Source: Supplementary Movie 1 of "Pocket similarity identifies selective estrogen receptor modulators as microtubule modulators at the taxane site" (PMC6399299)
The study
The authors compared drug-binding pockets by computer to look for compounds that might act at the taxane (paclitaxel) site of beta-tubulin. They then tested selected estrogen receptor modulators on microtubules, proliferation and death in cultured cells.

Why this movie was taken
It is the vehicle control (0.5% DMSO, no test compound) for a set of live-imaging movies of drug-treated cells. The cells are hTERT-RPE1, a human epithelial line, in a glass-bottom 96-well plate at 37 °C and 5% CO2, imaged on an IncuCyte Zoom with a 10x objective. DMSO and dye were added 20–30 min before the first image. Red is YOYO-3, the dye used to count dead cells. Cell bodies appear green, but the paper does not say what the green signal is. Single panel, field 1.70 x 1.27 mm, scale bar 300 µm. The printed clock runs from day 0, 0:00 to day 2, 4:00 (52 h) over 14 frames, about 4 h apart if evenly spaced.

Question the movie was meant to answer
Without any test compound, how do the number of cells, the area they cover and the number of YOYO-3-positive cells behave over about two days?

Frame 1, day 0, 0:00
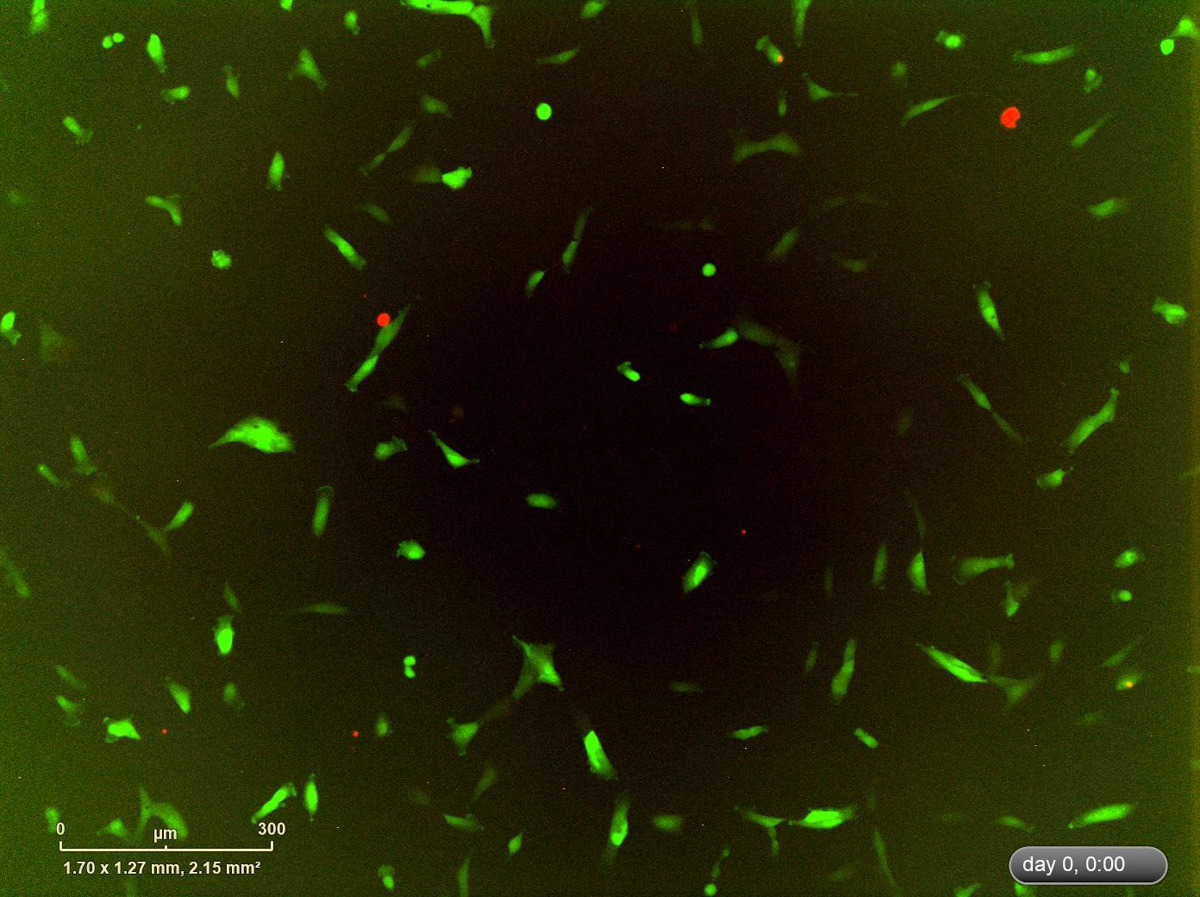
These are hTERT-RPE1 cells, telomerase-immortalised human retinal pigment epithelial cells that grip the substrate, crawl and divide while space and nutrients last. Microtubules support their polarised shape and, in mitosis, build the spindle that separates the chromosomes. Drugs acting at the taxane site of beta-tubulin disturb spindle function and can stall division or lead to death. This DMSO well sets the baseline for growth, spreading and death without a test compound.

The population starts sparse and mostly viable: roughly a hundred cells lie scattered with bare substrate between them, so few are limited by contact with neighbours. Most are attached and elongated, some with broad, ruffled ends or thin tails that suggest crawling. A few are compact and round, including touching pairs that are probably finishing division, although weakly attached or dying cells could look similar in a single frame. The cell-body signal varies widely between cells; its source is not stated, so it may reflect label content or cell thickness.

YOYO-3 is normally kept out by an intact plasma membrane and fluoresces on binding DNA. Only two large bodies and several small specks are positive, the specks probably being debris or nuclear fragments. This death predates the movie or arose within the 20–30 minutes after DMSO addition.

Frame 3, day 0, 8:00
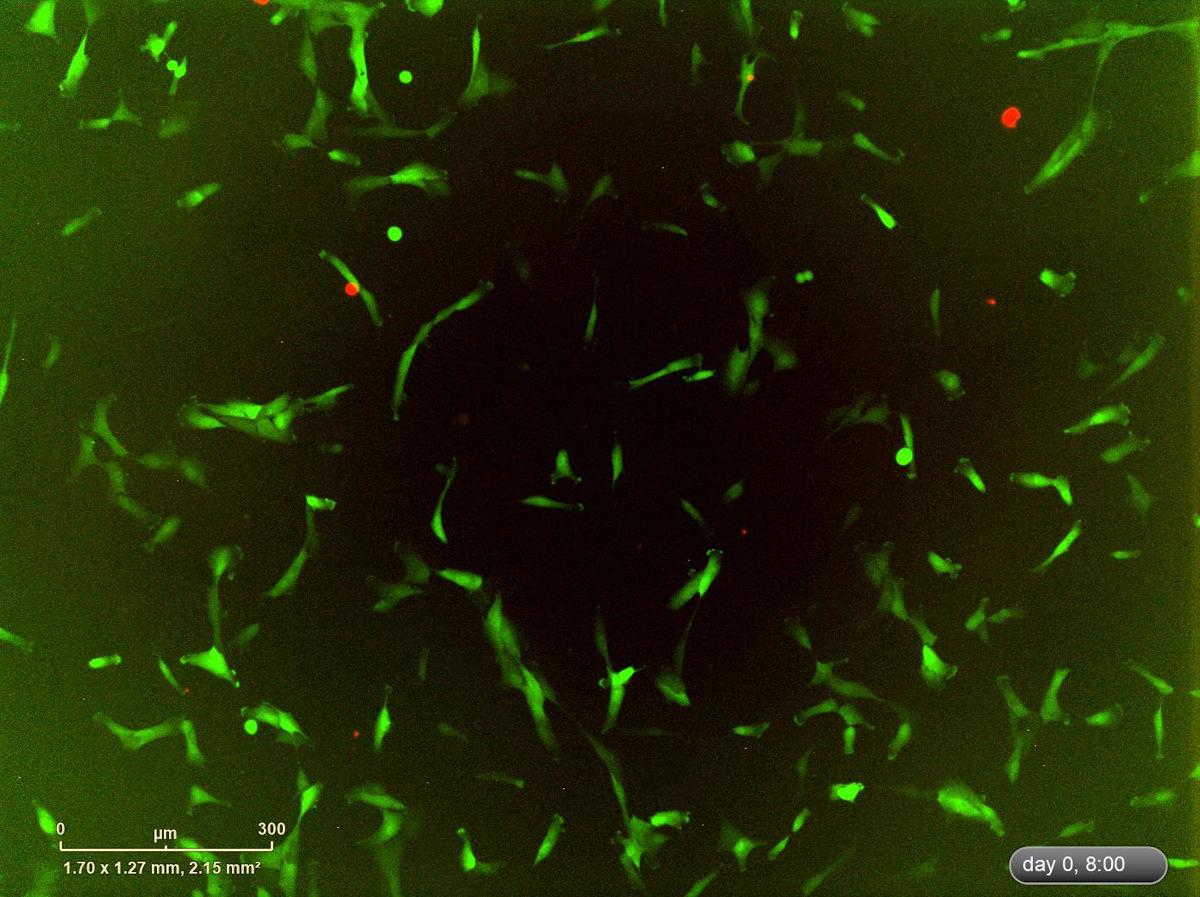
The population is expanding over the substrate, through spreading, crawling and probably division. Many compact cells have stretched into long spindles or branched shapes, some contacting others in short chains. The bright group left of the well centre has loosened into several flattened cells with visible borders. Attached cells have risen perhaps by a third, plausible for RPE1 cells dividing about once a day, though movement across the field edges also contributes.

The round pair low in the field at the start is gone without leaving YOYO-3-positive remains there, while other round cells and a touching pair have appeared, all excluding the dye. This turnover fits brief mitotic rounding followed by daughter respreading, and argues against widespread mitotic arrest, although individual divisions are not resolved.

Death remains rare. One large YOYO-3-positive body stays put; another, apparently the same one seen earlier, has shifted and lies against an elongated cell, so it was probably carried or drifted. Only an edge signal and a small speck look new.

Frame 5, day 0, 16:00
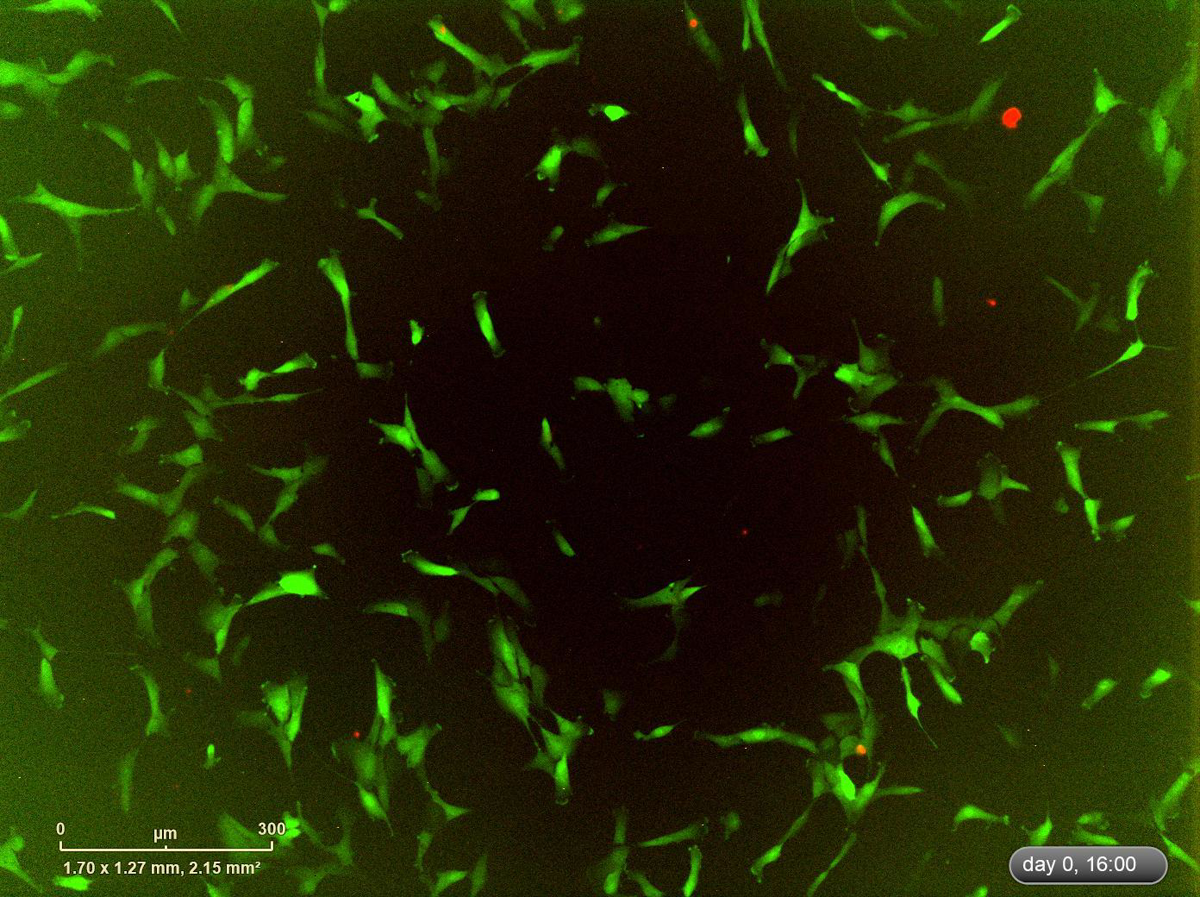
The population keeps growing and spreading: cell number and covered area have each risen by roughly a third since 8 h, about as fast as before. Clusters of several cells now sit low in the field, with ruffled free edges and narrow tails. They probably combine daughters that stayed close with migrating cells that met, but cells also separate: the chain left of the field centre has dispersed. Ample bare substrate suggests that crowding is not yet limiting growth.

The round, dye-excluding cells of 8 h have left their positions without YOYO-3-positive remains, and few comparably round cells are visible now. This strengthens the case for brief mitotic rounding and respreading with working spindles, although some loose round cells could have floated away.

Death stays rare. One large body remains fixed. The one that lay against an elongated cell has broken up: at 12:00 irregular, dimmer YOYO-3-positive pieces lay at the tip of a spindle-shaped cell, and now only a faint spot overlaps an elongated cell nearby, so living cells are probably carrying or engulfing the remains. Other specks differ: a few overlap spread cells, while several lie on bare substrate and have not moved, so those are probably substrate-bound debris.

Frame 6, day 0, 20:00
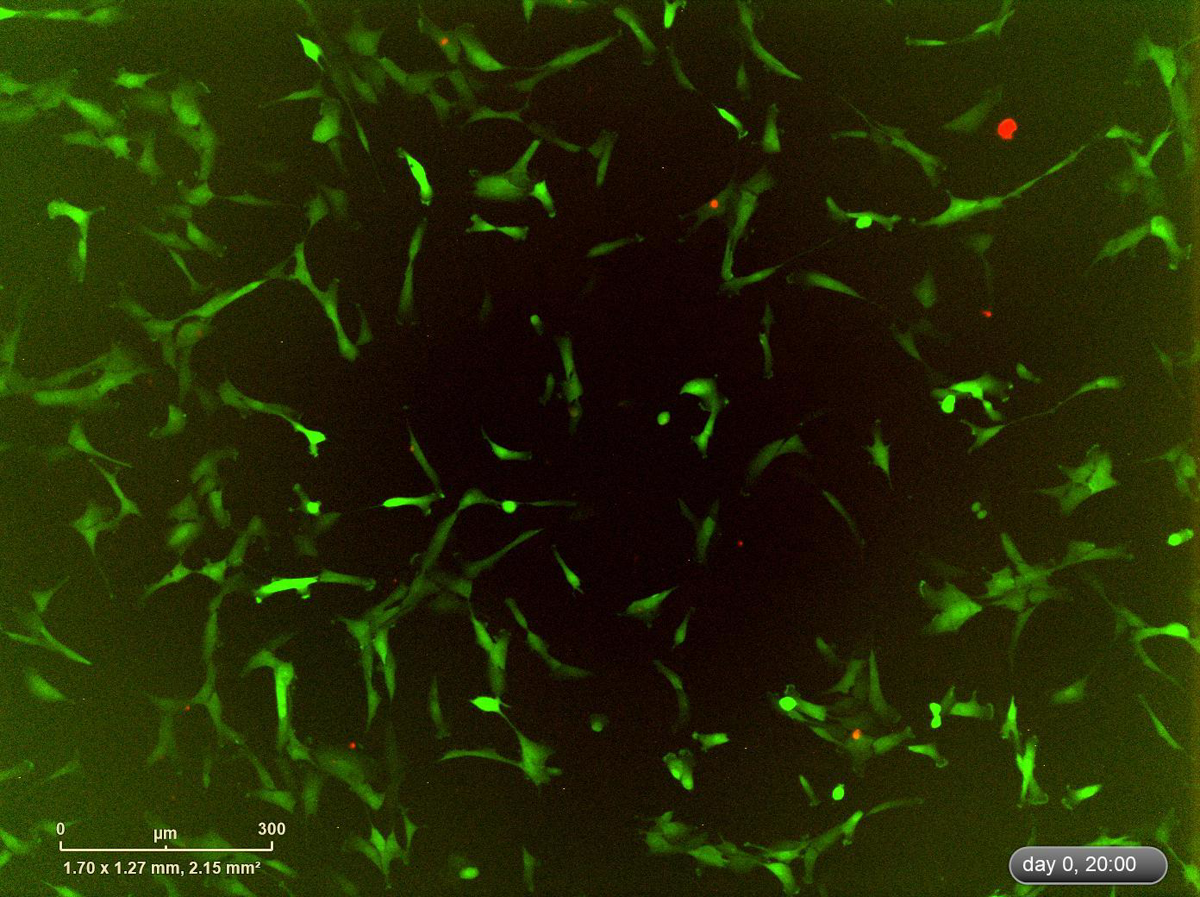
More cells are now rounded, probably because more were caught in or near mitosis. About a dozen compact, dye-excluding cells are scattered through the well, where few were evident at 16 h. One bright dumbbell has a narrow waist, as expected in cytokinesis, and a dimmer touching pair could be new daughters. In other work RPE1 cells took only about 30 minutes from rounding to division [PMC4946878], so this burst may reflect partial synchrony or chance sampling. Early death or detachment could also round some cells; whether they respread will help distinguish these.

Meanwhile the spread cells keep crawling: the branched cluster low on the right has rearranged, and a broad cell with a ruffled edge sits at its margin. Cell number has risen only modestly, and open substrate remains.

YOYO-3 shows no wave of death. One positive body moved about 40 µm with its cluster, supporting carriage or uptake, while several specks on bare substrate kept their positions relative to one another and are probably stuck debris.

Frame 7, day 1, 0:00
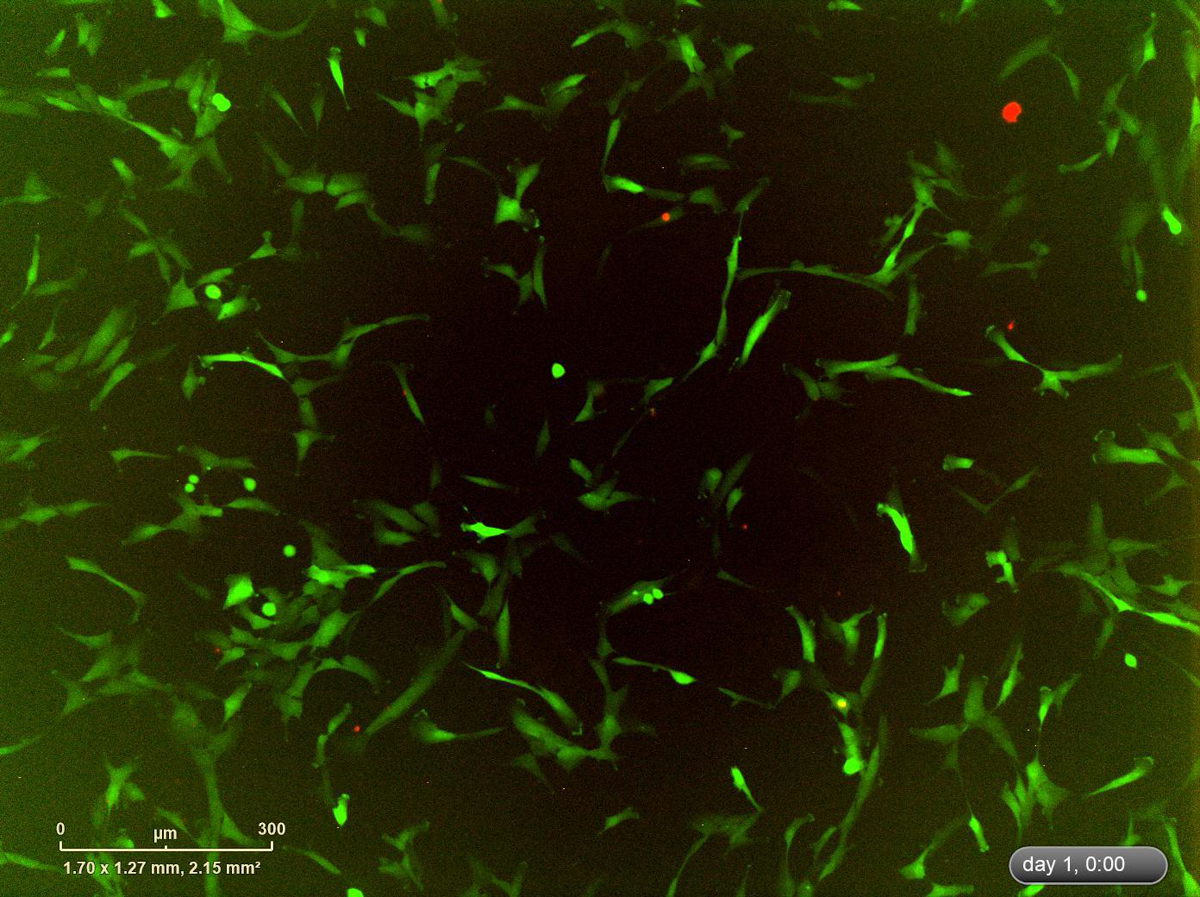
The population has kept dividing and crawling, and the round cells of 20 h now look more like passing mitoses than arrest or early death. Nearly all have left their positions without YOYO-3-positive remains, while a similar number of compact, dye-excluding cells has appeared elsewhere. A touching pair of small, equal round cells left of centre, each smaller than the single round cells nearby, is probably two newly separated daughters. Respreading itself falls between frames, so some loss by detachment remains possible.

Cells have also gathered in the lower left, where a few long cells and chains have given way to a crowded patch, probably through migration plus local division. Elsewhere substrate remains open, so density is uneven rather than limiting.

Death has not visibly risen, but crawling cells are shifting more of the old remains. Four YOYO-3 spots moved about 30–90 µm, among them one that had lain still on bare substrate for 12 h and now sits by the tip of an elongated cell, which probably pushed or pulled it. Another overlaps a bright, compact cell; it is probably the body already in that cluster, though a dying host cannot be excluded.

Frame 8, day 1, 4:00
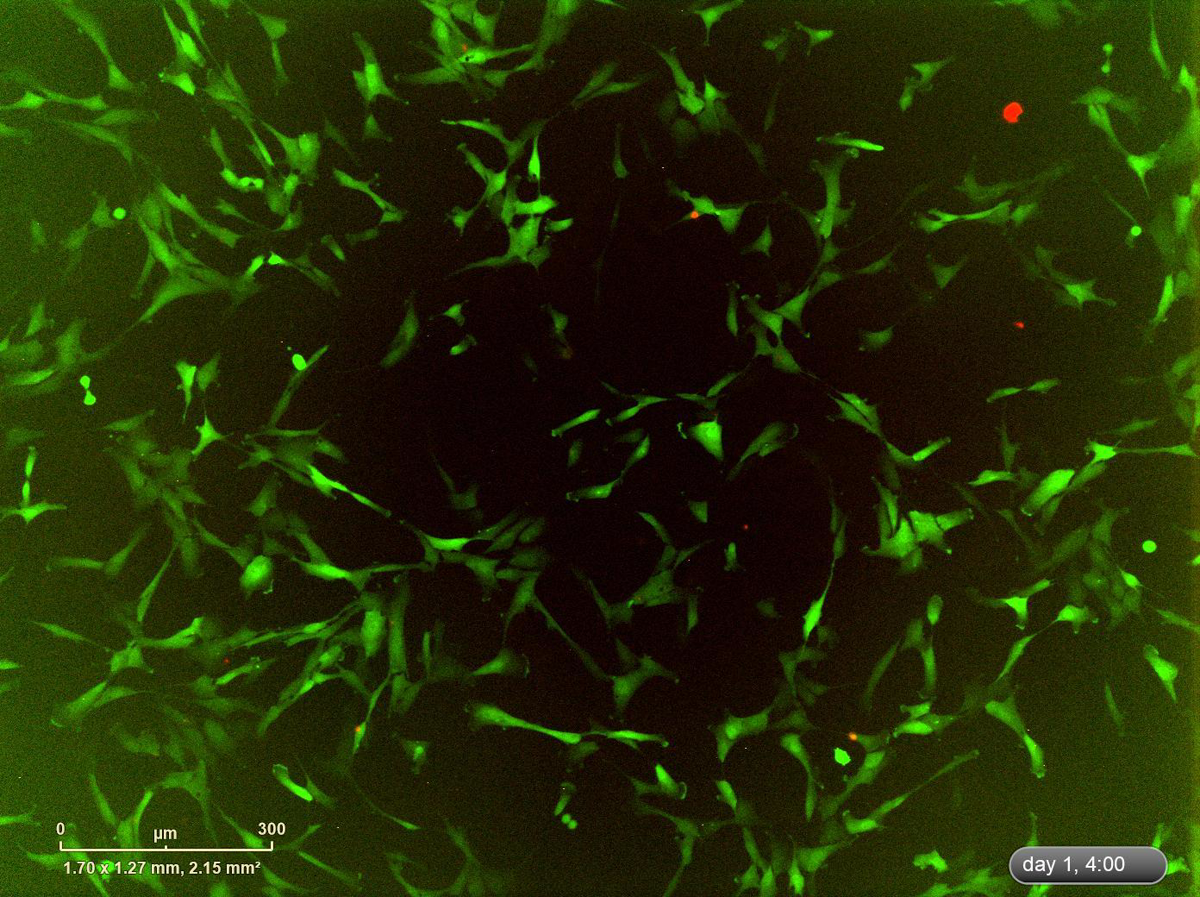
The population is still dividing, and rounding still resolves within one 4 h interval, as expected if spindles complete mitosis without arrest. The compact cells scattered through the left half at day 1, 0:00 have left their positions without YOYO-3-positive remains. Small, newly spread cells now lie side by side nearby, and some are probably respread daughters, although movement breaks the link to particular round cells. Fewer than ten compact cells or pairs are visible; one dumbbell near the left edge, two rounded bodies joined by a narrow waist, is probably in late cytokinesis.

Spread cells are crawling and lengthening into a looser network of chains across the lower left, and a tight cluster has formed right of centre. Covered area rises modestly, while bare substrate remains.

YOYO-3 shows no clear rise in death. The body that overlapped a bright compact cell now lies beside a compact, dye-excluding cell, favouring carried debris over a dying host. Another has stayed put while a cell moved over it, so overlap alone need not mean uptake.

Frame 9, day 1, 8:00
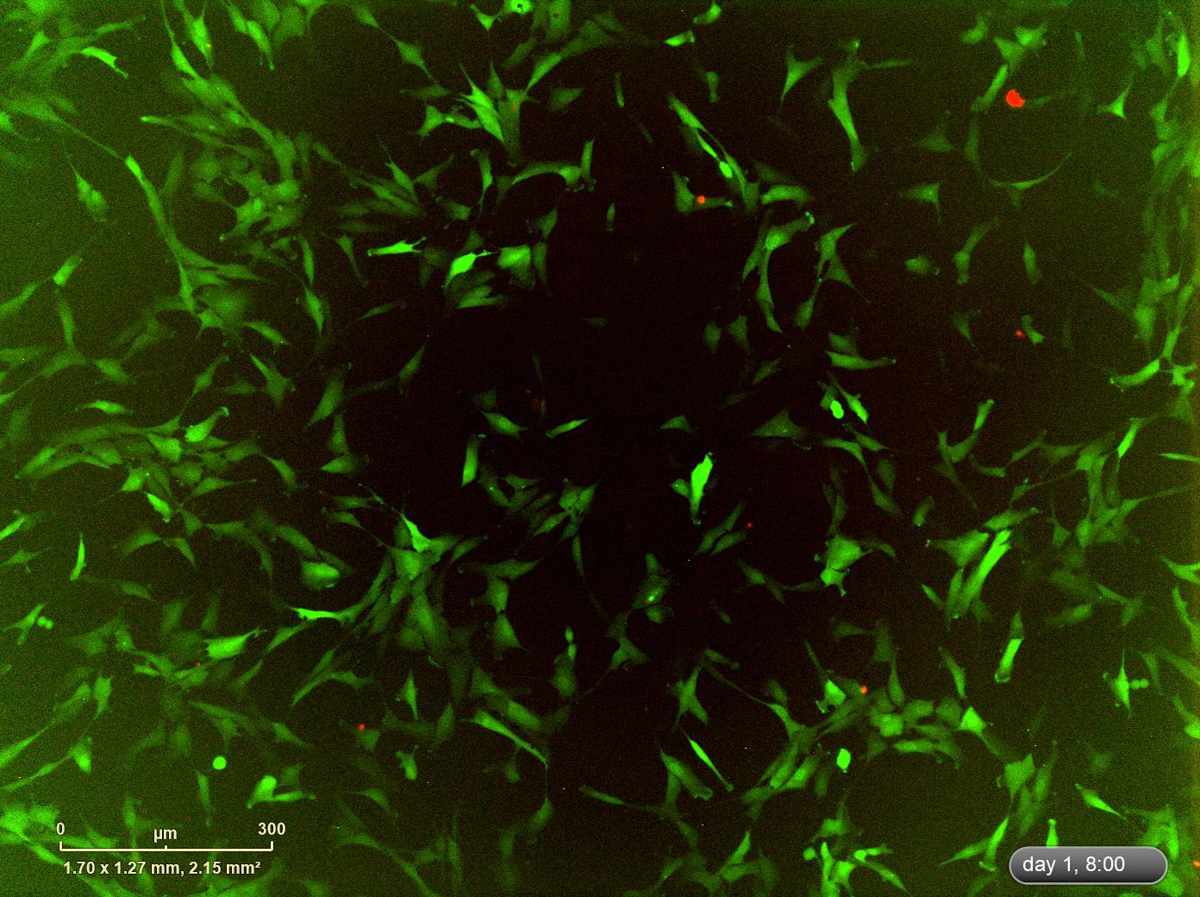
The population is still multiplying and migrating, with attached cells and covered area again clearly up. Below and right of centre, loosely spaced cells have become a crowded arc with many short, similar-sized neighbours, probably from convergence plus local division. The tight cluster right of centre has loosened, so contacts remain reversible, and bare substrate persists.

Division still appears to complete: the dumbbell near the left edge and most round cells have left their positions without YOYO-3-positive remains, while touching, dye-excluding pairs have appeared elsewhere. One angular, compact cell beside the arc, however, is still in place. If it is the same cell, it has stayed compact longer than ordinary mitosis usually takes; it may be poorly attached, delayed or unhealthy, but its membrane still excludes YOYO-3.

Death has not clearly risen; one new YOYO-3 spot at the lower right edge may have been carried in. The large body, motionless until now, has shifted about 15 µm and changed outline as a thin cell process reached it, so cells can probably tug it. The body near the compact cell has moved about 65 µm into the arc, consistent with carriage by neighbours, while another stayed put as its overlying cell left, suggesting bound debris.

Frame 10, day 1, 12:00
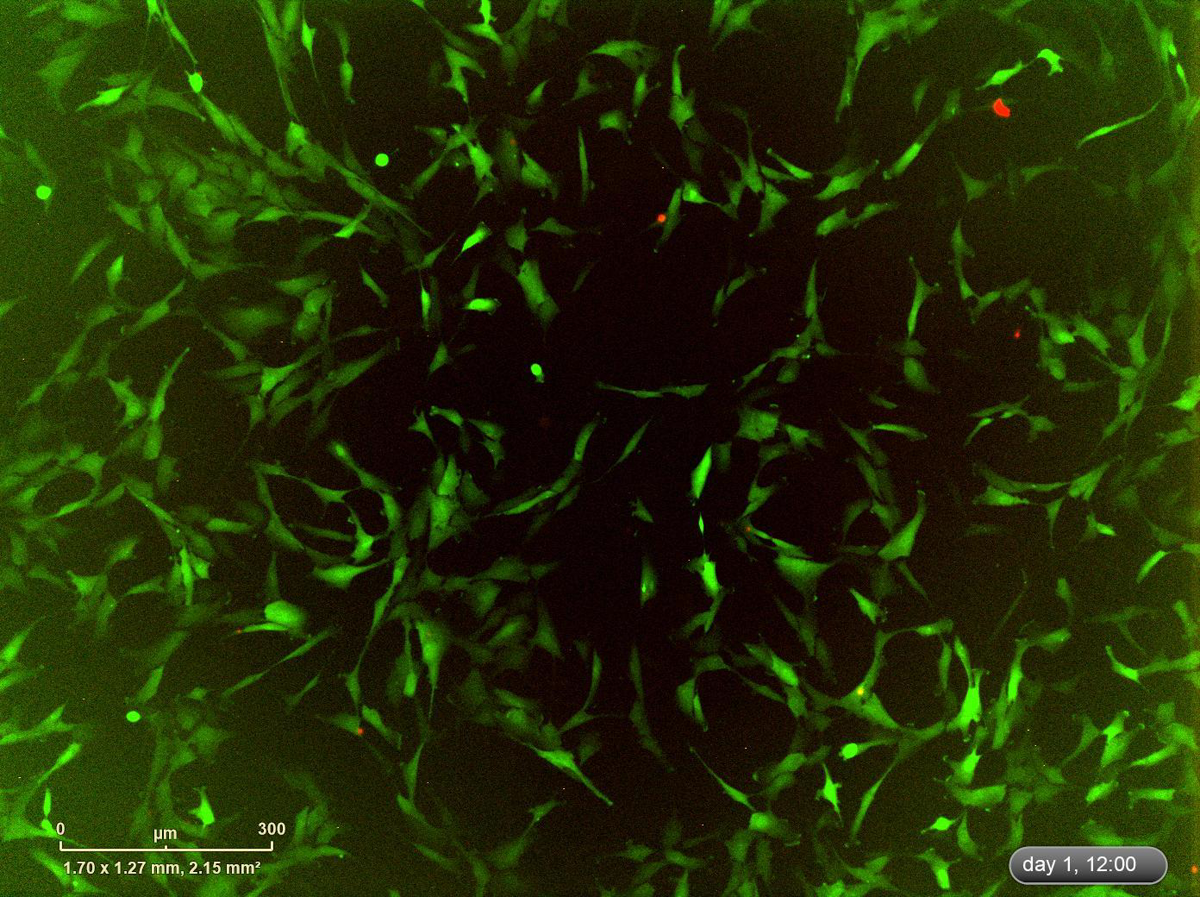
The population keeps growing, but this interval is dominated by rearrangement. The crowded arc of short cells below and right of centre has opened out, and its cells, or newcomers, now stretch into a ring around bare substrate. Similar chains curve around gaps left of centre. Crawling cells probably align where they touch and pull on one another, so contacts guide them without holding them in a fixed sheet. Cell number and covered area are at most modestly higher.

Division still appears to resolve: the touching pair near the right edge and most other round cells have left their positions without YOYO-3-positive remains, and isolated round, dye-excluding cells have appeared elsewhere. Beside the former arc there is now a bright oval cell body continuous with, or overlapping, a tapering process, and a second angular cell with drawn-out tips just below it. If either is the compact cell of 8:00, it is beginning to spread; a new mitosis or a newcomer could look alike.

Death shows no clear rise. The arc's YOYO-3 body barely moved while its neighbours rearranged, and it now overlaps a spread cell at the ring's edge. The large body has shifted again, by nearly 20 µm, as cells reach past it, so it is not firmly bound.

